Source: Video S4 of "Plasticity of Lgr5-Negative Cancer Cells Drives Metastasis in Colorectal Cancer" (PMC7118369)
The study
The authors use mouse colorectal cancer organoids (VillinCre-ERT2; APC fl/fl; KRAS LSL-G12D/+; TP53 KO/KO; R26R-Confetti; Lgr5 DTR-eGFP) transplanted into immunodeficient NSG mice. They ask how cancer stem cells, which express Lgr5, and cancer cells without Lgr5 behave at different steps of metastasis.

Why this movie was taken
It is one of a set filming individual tumor cells in living, anaesthetised mice by multiphoton microscopy. According to the methods, the tumors imaged this way were grown under the skin of the flank and surgically exposed. All tumor cells express Confetti-RFP (red); Lgr5+ cells additionally express eGFP (green). The stroma is not fluorescently labelled; collagen I was recorded by second harmonic generation, presumably the blue channel. No drug treatment is mentioned. Single panel; white dashed lines mark cells the authors chose to follow. Images were taken every hour; the printed clock runs from 0 to 4 h, so about five time points, each repeated in the file. Drift was corrected. Scale bar 50 µm.

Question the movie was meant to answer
Do the outlined tumor cells change position over 4 h, in what manner, and do they carry the Lgr5 reporter?

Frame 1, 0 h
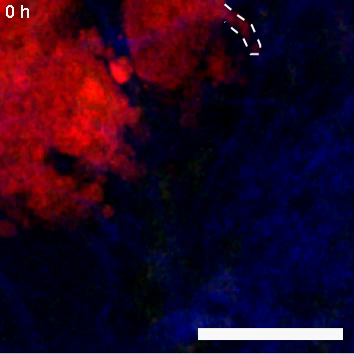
These are mouse colorectal cancer cells growing under the skin as epithelial nests embedded in stroma. APC loss drives Wnt signalling without normal restraint, oncogenic KRAS sustains growth signalling, and p53 loss removes a brake on damaged cells. In such tumours, Lgr5, itself a Wnt target, marks a stem-like subset, while other cancer cells lose it as they differentiate. Carcinoma cells usually stay joined by cell-cell adhesions; to invade they must loosen these or move together, pushing through or along matrix. The movie asks whether cells at the edge do this, and whether they carry the Lgr5 reporter.

At the start, RFP-expressing cells form two dense lobes separated by a narrow stromal cleft, with the probable collagen signal diffuse and faintly fibrous in the stroma beyond. The margin is ragged: a few rounded cells sit at the edge or in the cleft, although they may connect to the lobes outside this optical plane. The outlined group is a dim, slender projection, roughly 20 µm long, reaching from the upper lobe into stroma, perhaps one elongated cell or a few in file. It shows no clear Lgr5-eGFP, nor do the lobes; the faint specks in the stroma are probably autofluorescence. A single time point cannot show migration.

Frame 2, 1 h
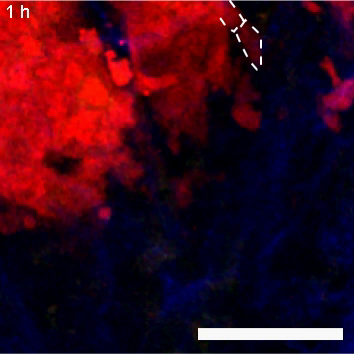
The outlined projection now looks more like a short file of cells than a single process: the authors draw two units end to end, the rear one still touching the upper lobe. The front one reaches about 5 µm further into the stroma than the earlier tip. That would fit a leader pulling on matrix with a follower attached by cell-cell junctions, a pace plausible for carcinoma strands, though neither traction nor junctions are visible. Neither cell shows clear Lgr5-eGFP.

The imaged depth has probably shifted: RFP is brighter overall, and cells appear below the upper lobe and far out in the stroma, too distant to have crawled from the lobes within an hour. The small tip advance is therefore provisional, although landmarks such as the rounded cell at the lower lobe's edge barely move sideways. The cleft cell also stays put but now shows a blunt extension along the cleft, either a new protrusion or a part previously out of plane.

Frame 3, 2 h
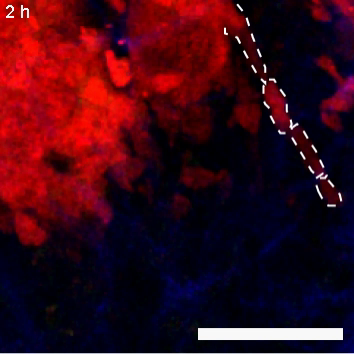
The outlined cells now form a continuous single file, still rooted in the upper lobe and reaching about 54 µm deeper into the stroma than the tip an hour ago. The authors draw four units end to end instead of two, each slender and aligned with the file, as in collective invasion where cells keep contact while leaving the nest. Division could not add this many cells in an hour, so the extra ones either streamed out of the lobe or were already there at another depth.

The imaged plane itself seems to have held still this time: the collagen texture beside the file largely matches the previous hour's, unlike the hour before, and the neighbouring tumour cells keep their places, while almost no RFP lay along most of this path at 1 h. That favours real movement, although a strand tilting or climbing into the plane is not excluded. The pace is fast but possible for carcinoma cells; breast carcinoma cells on narrow fibres in culture crawl at about 1.2 µm/min (PMC8234170). The straight, narrow path suggests a pre-existing track, probably matrix or a vessel, though none is visible. No unit shows clear Lgr5-eGFP, so the file appears Lgr5-negative.

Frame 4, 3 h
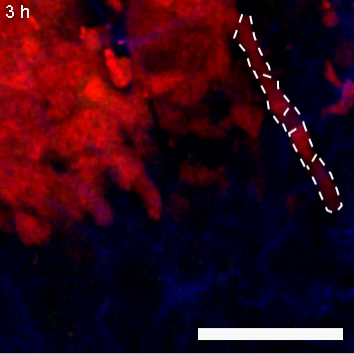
The file of tumour cells now holds its length while probably rearranging inside: its front creeps only 2-3 µm further, yet the authors draw about five segments where there were four. The extra boundary may mark a cell joining from behind, or simply a junction that has become visible. Where one stretch of the file was RFP-bright there are now two, one in about the same place and one about 15 µm nearer the tip, although the lobes are dimmer than an hour ago. A bright follower could have moved up behind a stalled leader, or one bright cell could have advanced and another taken its place; hourly images cannot tell these apart. The rear outline closes beside the upper lobe, though a true break in contact is not clear. No segment shows clear Lgr5-eGFP.

A near-halt after a 54 µm jump is not steady crawling. The collagen pattern is again unchanged, so stop-and-go movement, known from carcinoma cells elsewhere, fits at least as well as a change in imaged depth.

At the lower lobe, an RFP-positive finger now reaches roughly 15 µm into the stroma, still attached at its base. With the surrounding collagen in place it is more likely a new invasive protrusion than a cell newly in plane, although the second cannot be ruled out.

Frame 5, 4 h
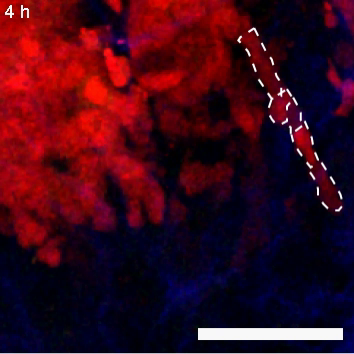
The file stays nearly stalled at its front while its drawn rear shortens: the rear edge of the outline lies about 6 µm further from where it was and the first drawn boundary advances about 7-8 µm, while the tip and front two boundaries hardly move. Five outlines remain, but one near the middle has become rounded and sits beside a slimmer neighbour, as if followers were crowding where the path is blocked. The two RFP-bright stretches stay roughly in place, so the idea of followers moving up now rests mainly on the authors' outlines. RFP is still continuous between the rear of the file and the upper lobe, so detachment remains unproven. No outlined cell shows clear Lgr5-eGFP.

At the lower lobe, the earlier finger persists, a second about 12-14 µm long appears beside it, and a rounded cell emerges at the margin. Nearby gaps in the lobe stay put and the collagen pattern is unchanged, which argues against sideways drift or a large focal shift and makes multicellular outgrowth more likely. A dim RFP band newly appears in the stroma; RFP is brighter in the lobes too, so this may be cells just out of focus becoming detectable rather than cells arriving.

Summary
These colorectal cancer cells, driven by APC loss, oncogenic KRAS and p53 loss, grow as cohesive nests. To leave a nest, carcinoma cells must drop their junctions or move while joined, pulling on matrix or following a track. Here RFP-expressing cells form two lobes with a ragged margin at 0 h, and a short projection reaches from the upper lobe into stroma. By 1 h it is drawn as two cells in line, its tip about 5 µm further out. At 2 h it is a file of four, with the tip about 54 µm beyond that. The collagen texture changes between 0 and 1 h, when imaged depth probably shifted, but stays matched from 1 to 4 h, so the large jump is probably at least partly real movement, although a strand rising from another depth could add to it. From 2 to 4 h the front nearly stops. The file is drawn as five cells from 3 h, and by 4 h its drawn rear lies about 6 µm further on, as if followers were closing up, while one middle cell looks rounded. The lower lobe shows finger-like outgrowths at 3 and 4 h. Most of the nest interior stays in place.

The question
Partly answered. The outlined cells change position, and their arrangement resembles collective, single-file migration out of the nest, with neighbours kept in contact. The 1 and 2 h frames show the large advance; 3 and 4 h show a stalled front and a rear drawn further forward. A similar burst occurs in another recording of the set, where an outlined group advances about 56 µm in one hour. Speed and cell identity remain uncertain, because images are hourly, one depth is shown, and the tracking rests on the authors' outlines. Detachment from the lobe is not proven. No outlined cell shows clear Lgr5-eGFP in any frame, so they appear Lgr5-negative. No clearly positive tumour cell is in view here, but the other recordings of the set show strongly eGFP-positive tumour cells, so the reporter works in this system; whether display settings match is unknown. In patient-derived organoids, LGR5-low clusters also migrate faster than LGR5-high ones (PMC11026456).

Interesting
1. The file stays narrow and nearly straight from 2 to 4 h. The cells could be using a pre-existing track, such as a collagen gap, nerve or vessel; moderately likely, since none is visible. Injected fluorescent dextran, nerve labelling and full-depth stacks of collagen signal would distinguish these.

2. The lower lobe's fingers (3 and 4 h) point roughly the same way as the file. Aligned matrix or a shared attractant gradient might orient both; low confidence in the cause, although the unchanged collagen around the fingers suggests they really grew. Faster three-dimensional imaging, with fibre orientation measured and collagen crosslinking or chemokine receptors inhibited, would test this.

3. One mid-file cell looks rounded at 4 h beside a slimmer neighbour. It may be squeezed by crowding behind the stalled front, or rounding before division; low confidence, from one frame and a drawn outline. A nuclear histone reporter filmed every few minutes would separate the two.

